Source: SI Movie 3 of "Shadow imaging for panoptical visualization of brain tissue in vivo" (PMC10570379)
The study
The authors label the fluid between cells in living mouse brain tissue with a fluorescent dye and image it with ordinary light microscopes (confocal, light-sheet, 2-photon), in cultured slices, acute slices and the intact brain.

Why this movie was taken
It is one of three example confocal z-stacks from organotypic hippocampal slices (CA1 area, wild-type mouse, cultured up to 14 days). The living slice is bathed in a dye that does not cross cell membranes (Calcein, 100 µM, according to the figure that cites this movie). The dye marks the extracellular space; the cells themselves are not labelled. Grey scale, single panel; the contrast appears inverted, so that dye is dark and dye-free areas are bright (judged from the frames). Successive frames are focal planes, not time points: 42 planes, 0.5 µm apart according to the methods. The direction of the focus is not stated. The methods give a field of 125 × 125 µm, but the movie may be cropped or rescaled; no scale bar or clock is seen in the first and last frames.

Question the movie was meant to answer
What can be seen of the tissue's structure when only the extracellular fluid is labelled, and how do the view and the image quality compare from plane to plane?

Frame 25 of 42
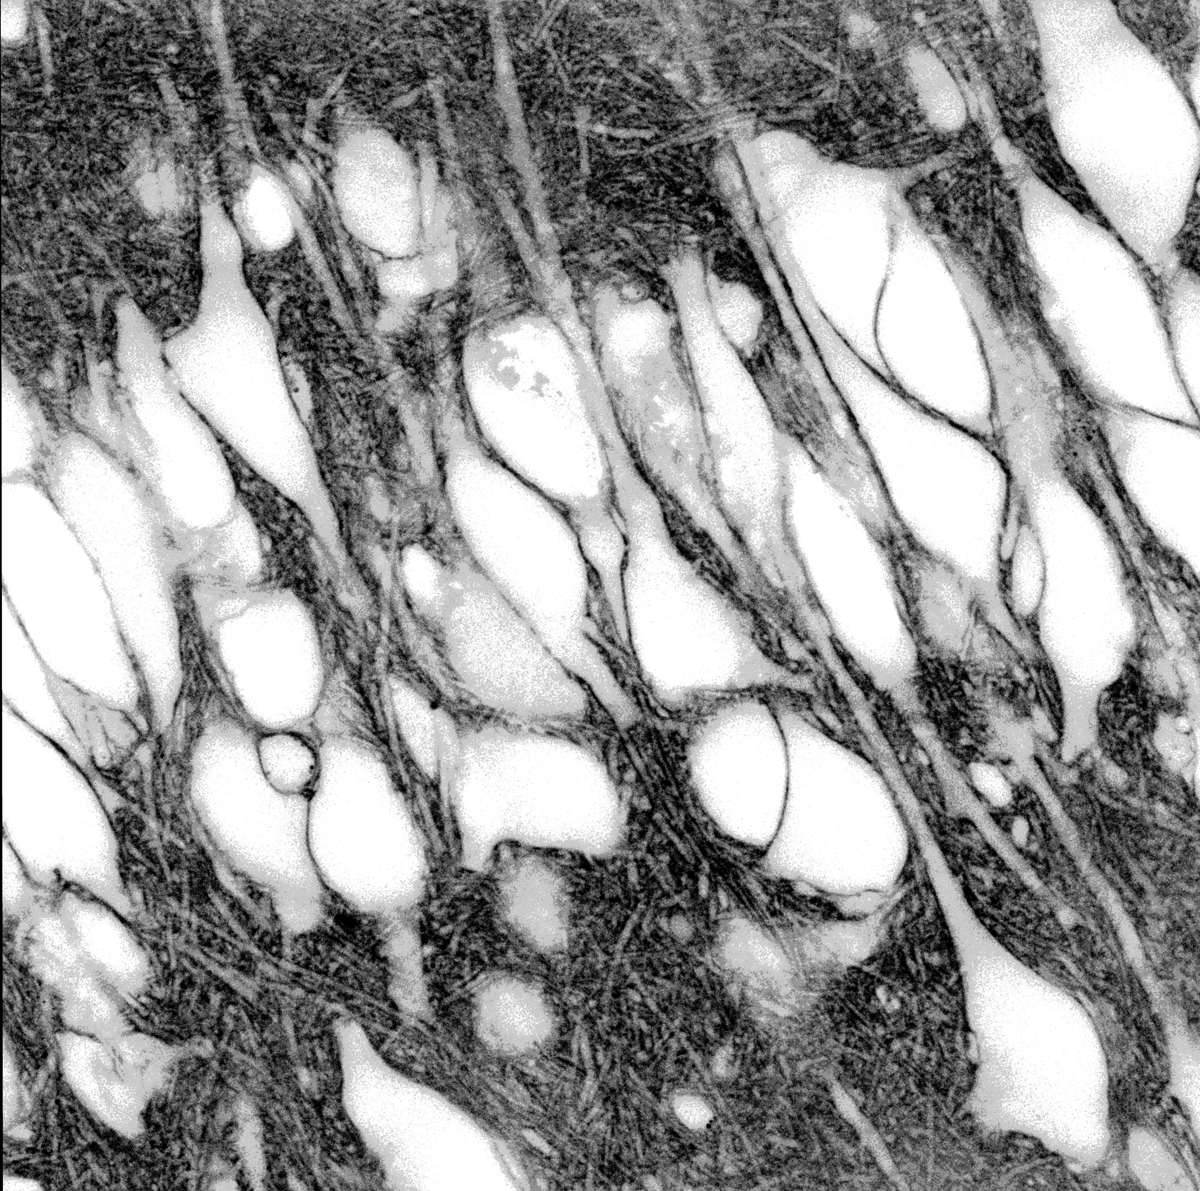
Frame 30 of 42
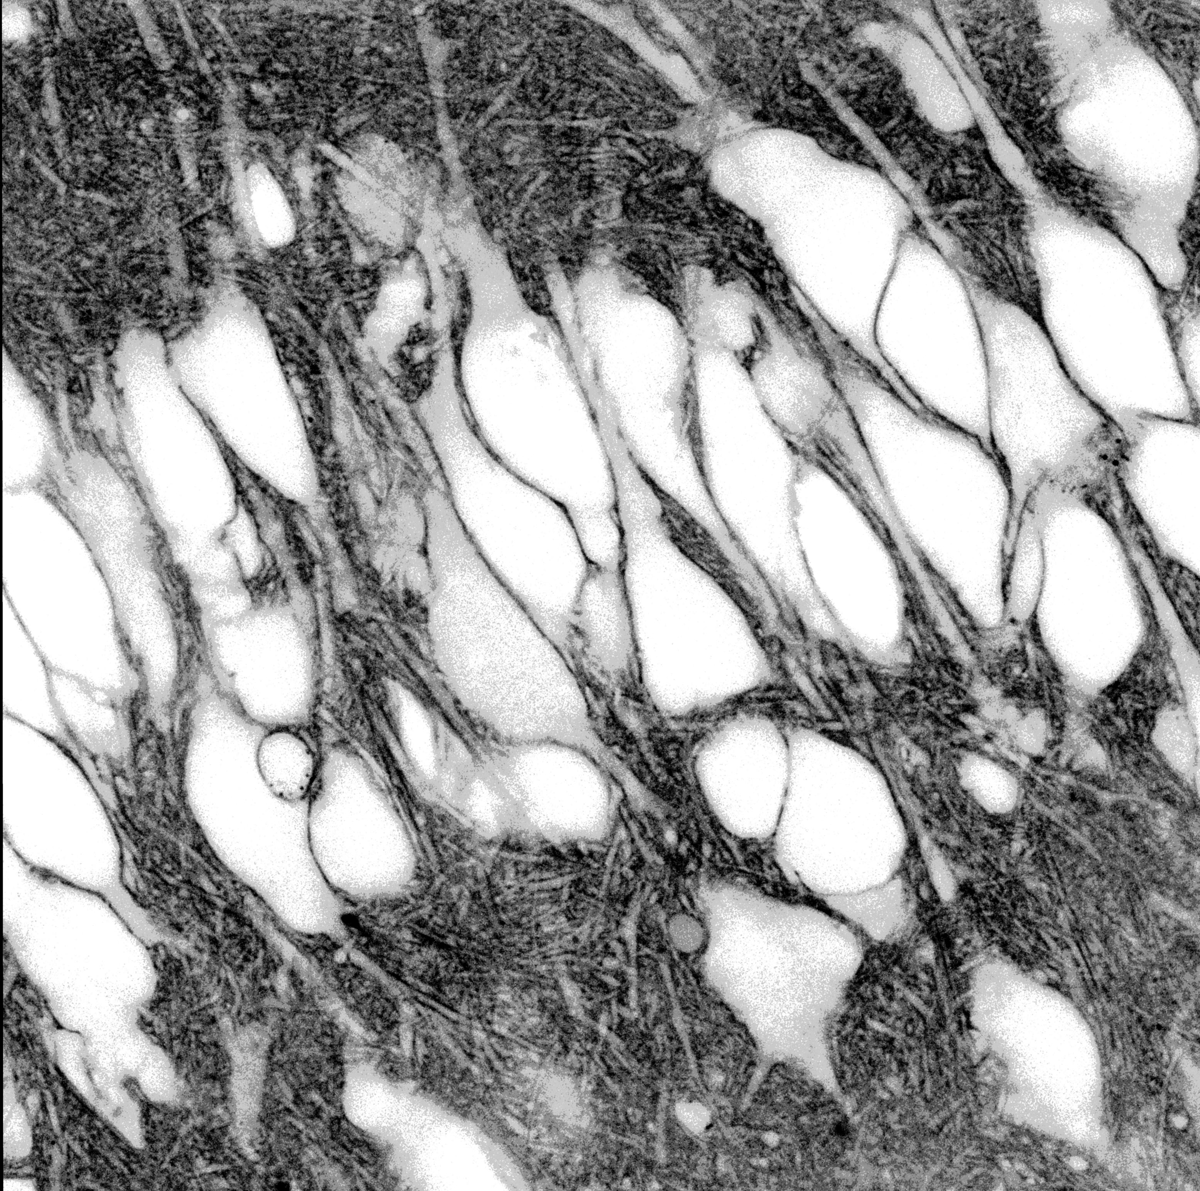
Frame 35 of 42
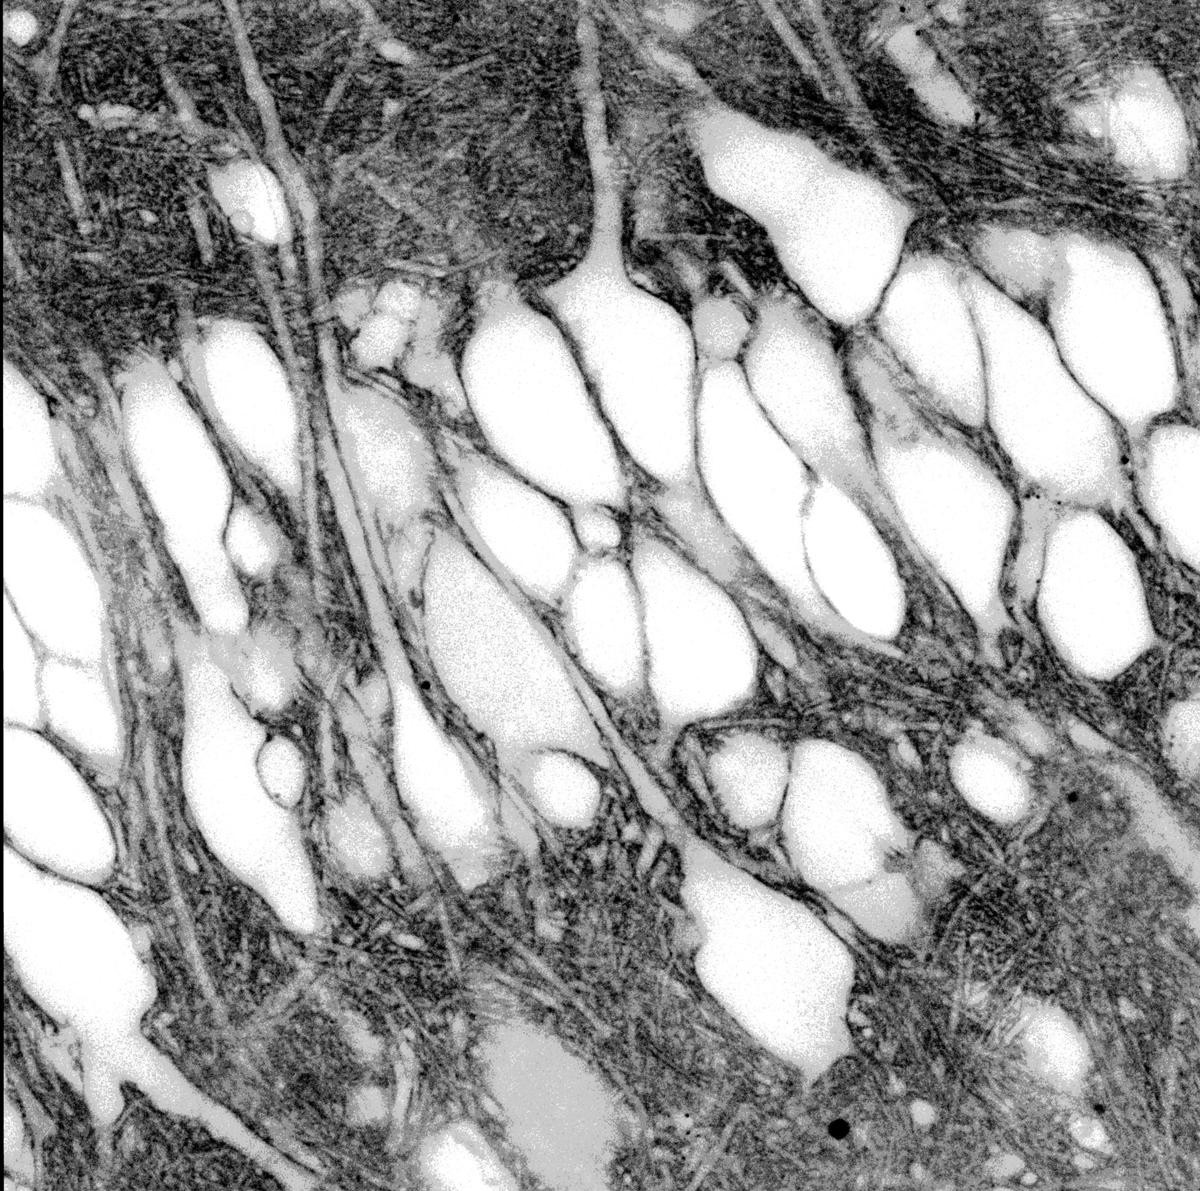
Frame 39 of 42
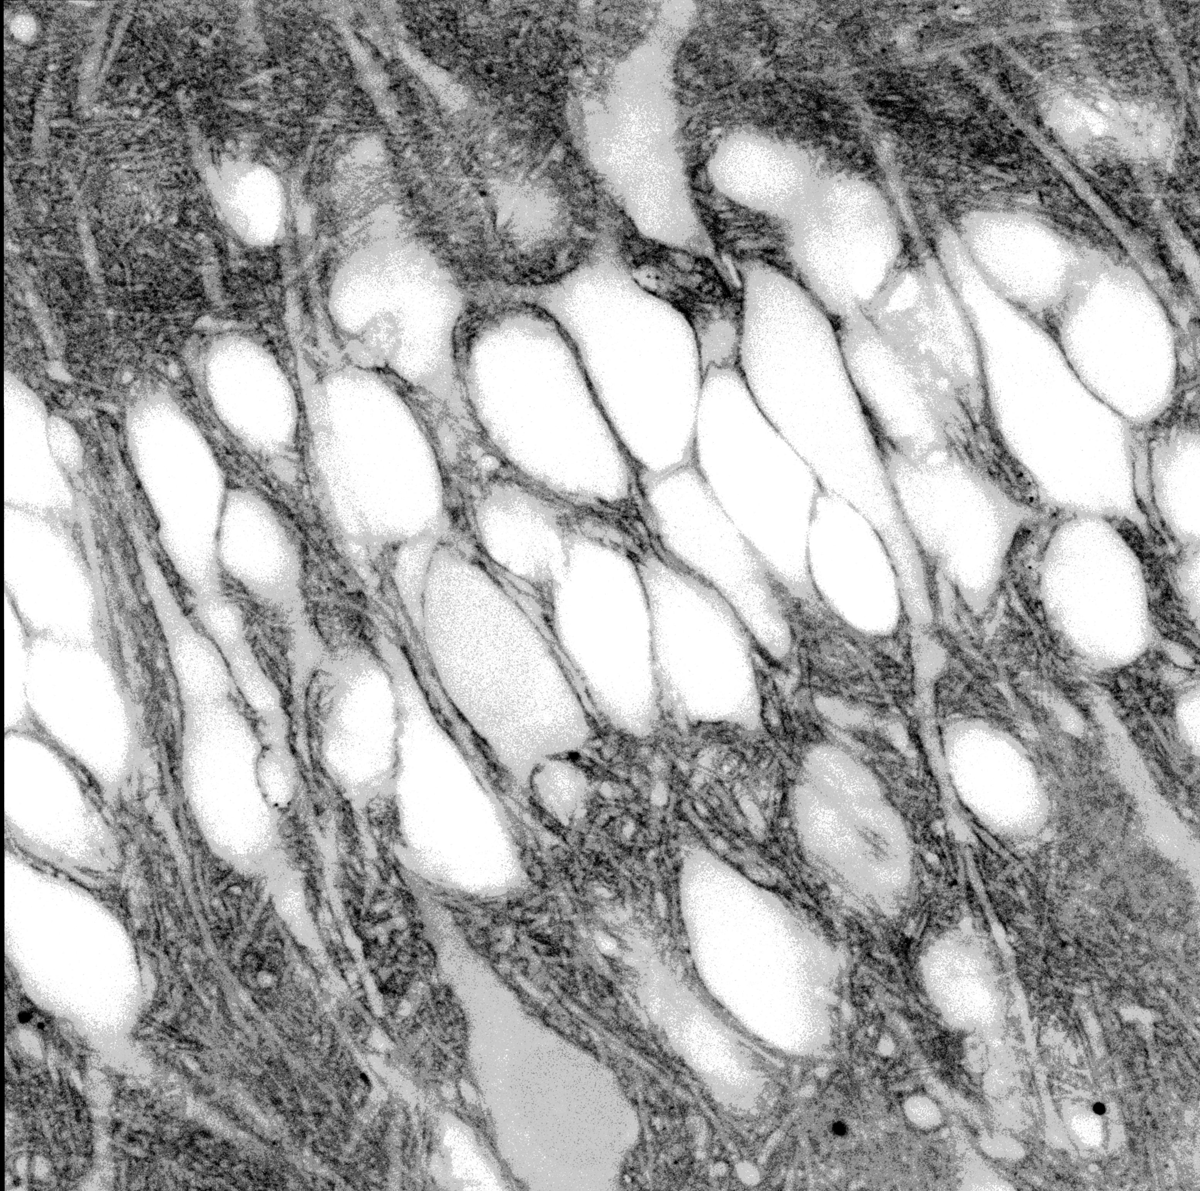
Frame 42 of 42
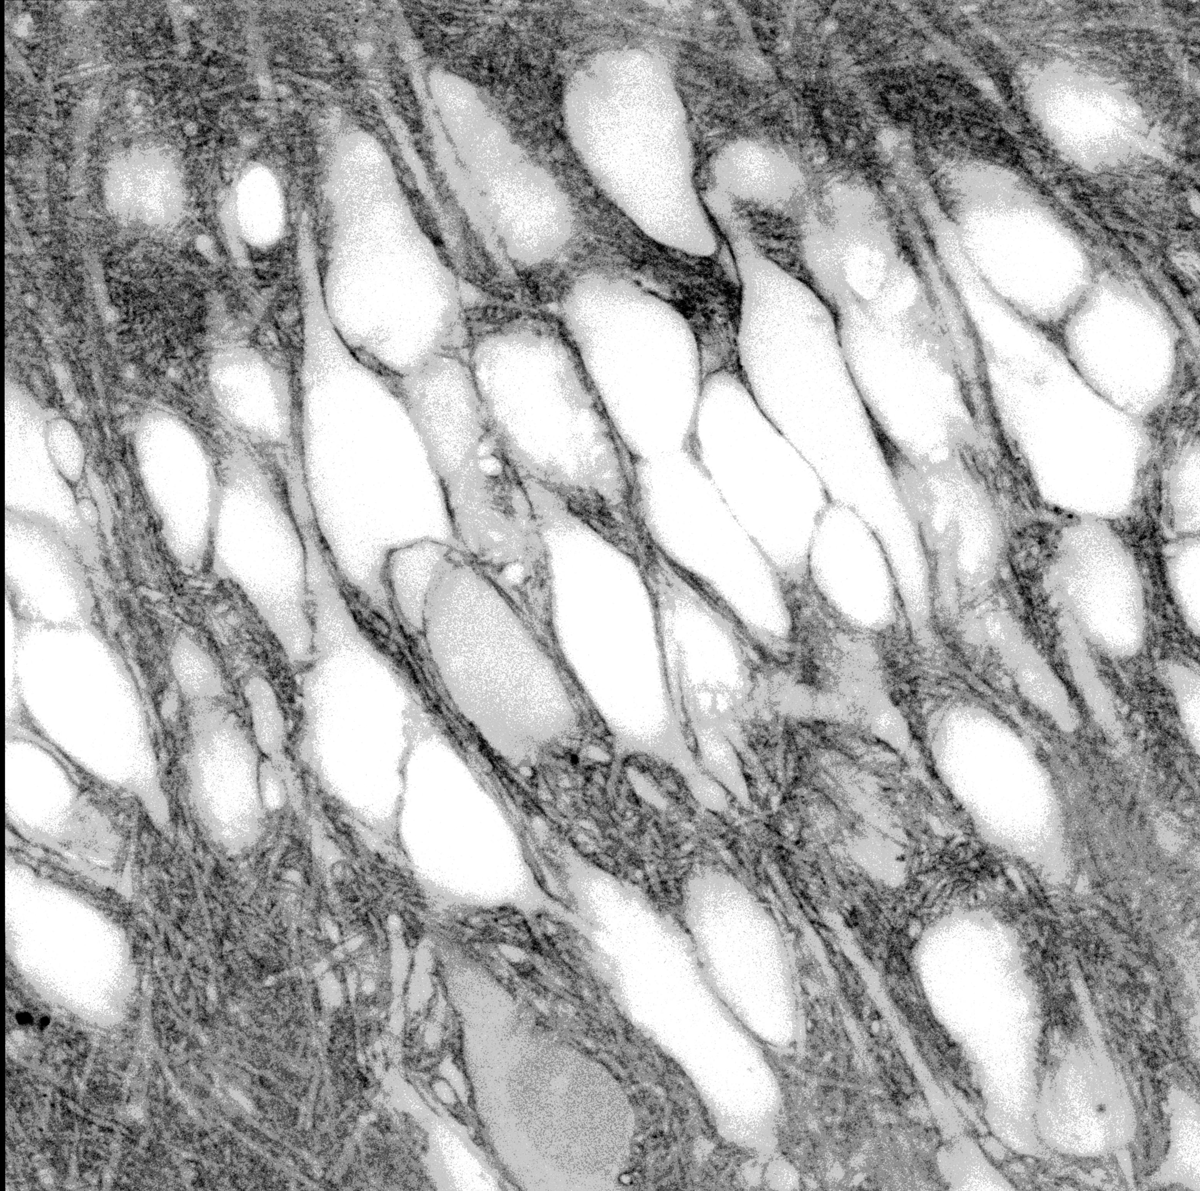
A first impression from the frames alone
A process-bearing oriens cell has an evenly grey interior and a darker disc that may be a dye-holding nucleus. Seen: this body enters as a flat grey patch near frame 31 and grows into a crisp-edged profile with a thick taper toward the pyramidal layer (frames 37 to 40). It never becomes dye-free, although neighbouring somata in the same planes do. At frame 42 it contains a darker round disc. Established: a membrane-impermeant dye stays out of intact cells, and small dyes that enter a cell usually spread into the nucleus. Inference: blur from above or below would not be expected to draw a nucleus-sized disc inside the cell, so partial Calcein entry is favoured here more than in the other grey bodies. The cell may be slowly leaking, or it may be a distinct cell type taking up dye. The display seems to have few grey levels near the top of its range, so intensities are only a guide.

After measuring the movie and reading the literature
One grey neuron probably contains leaked dye
In a living mouse brain slice bathed in a dye that should stay outside cells, one large cell holds a faint, steady signal with a stronger round patch that is probably its nucleus, so some dye has probably leaked in, much as the authors describe for dead or damaged cells.

What is untested comes first: there are no raw intensities, no planes past frame 42 and no death marker, and two of three tests against blur came out neutral. The claim concerns one cell among about 36-44 soma profiles per plane.

The first reader saw a large tapered cell on the oriens side of CA1, grey inside, with a darker disc. Both are there. The cell appears at frames 29-30 and then holds about one display step of signal, while three nearby dye-free somata are essentially at zero by frame 42. The movie shows bright tones in coarse steps, so the evenness is partly display, and no concentration can be read.

The disc emerges at frame 39 and strengthens through 42, from 5% to 48% of its pixels above a fixed level, against at most 10% in cytoplasm. It is about 130 pixels across and contains a fixed dye-poor spot, like a nucleolus. Neuropil signal falls over these planes, so overall brightness is not the cause.

The serious rival is neuropil just beneath the cell. The disc's rise along depth and its texture resemble real soma ends, the outlined area falls 8%, and a fainter grey soma without a disc also darkens. Geometry favours a nucleus. The narrowest width is 133 then 136 pixels while the disc appears; 46 automatically found ends of dye-free somata shrank to a median 0.86, though 6 of 46 did not shrink. Frame 42 is also only about 6 um into a body 12-16 um wide, so near its middle (inference).

One cell in each of two other movies, of five opened, agrees: SI Movie 5 has a nearly black cell with a darker nucleus, SI Movie 1 a grey soma with a faint disc, though the contrast is small and one frame is equivocal. SI Movies 2 and 8 have grey bodies without a clear disc.

I favour dye inside this cell at about 80%, and a nucleus at about 75%. Why the dye entered, and whether the cell is dying, leaking slowly or using membrane channels, is untested; depth is not time.

The authors already explain dye-filled bodies as dead or lysed cells and suggest a viability readout. Calcein also enters slice cells after long fixation (PMC10521345), and a review says cells left after a week in culture are intact (PMC10902105). What remains is one partly filled, probably nucleus-enriched cell: a modest new instance of a known effect.

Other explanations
1. Disc is neuropil blurred through the cell's thinning floor: about 15-20%. For: rise above one step 0.04, 0.10, 0.21, 0.36 resembles 16 soma-to-neuropil transitions (median 0.04, 0.09, 0.27, 0.57); plane-to-plane texture correlation 0.23 vs 0.24; 6 of 46 soma ends do not narrow; area down 8%. Against: steady width, expected mid-cell position, nucleolus-like spot, matching cells in two movies. This rival concerns the disc; it does not readily explain the one-step grey from frame 33 on.
2. Autofluorescence or intrinsic cell-type signal: about 10%. The authors report no appreciable autofluorescence after laser lesions without dye, not tested for this cell. Nucleus above cytoplasm argues against it (established knowledge).
3. Regulated entry through pannexin or connexin channels in a living cell: a mechanism within dye entry, about 10%; untested.
4. Display artefact: explains flat cytoplasm, not the difference from neighbours or the disc.

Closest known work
Nearest: PMC10570379 itself (opened in passages; peer review file): dead or lysed cells fill with the extracellular dye. Left as new: only a single partly filled, probably nucleus-enriched cell in an unlesioned organotypic slice.
PMC10521345 (opened in passages): Calcein enters cells of organotypic slices after long PFA fixation; here no fixation. Nuclear enrichment not mentioned in passages read.
PMC10902105 (opened in passages): says cells remaining in organotypic slices after a week are intact; this cell would be an exception.
PMC4382970 (opened in passages): Panx1-dependent ethidium uptake in hippocampal neurons after chronic stress; different dye, acute slices.
PMC10406607 (opened in passages): extracellular-dye nanoscopy; no matching statement found.

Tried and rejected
Texture between planes: not discriminating (disc 0.23; soma ends median 0.24; neuropil 0.66-0.83). Rise along z: not discriminating. Narrowing test: favours an intact wall but not decisive, 6 of 46 controls overlap; this control set was automatic and not checked cell by cell. An automatic disc mask ran beyond the disc and was replaced by a straight band profile. One SI Movie 1 'free' patch (220.2) was an outlier and another point lay outside a soma; both were set aside. Grey-body count is confounded by soma ends: 2, 3 and 8 flagged profiles at frames 36, 39, 42, most of the 8 at the stack edge, where few planes could be checked. Literature: eight searches with no direct match for nucleus-enriched partial filling in shadow imaging.

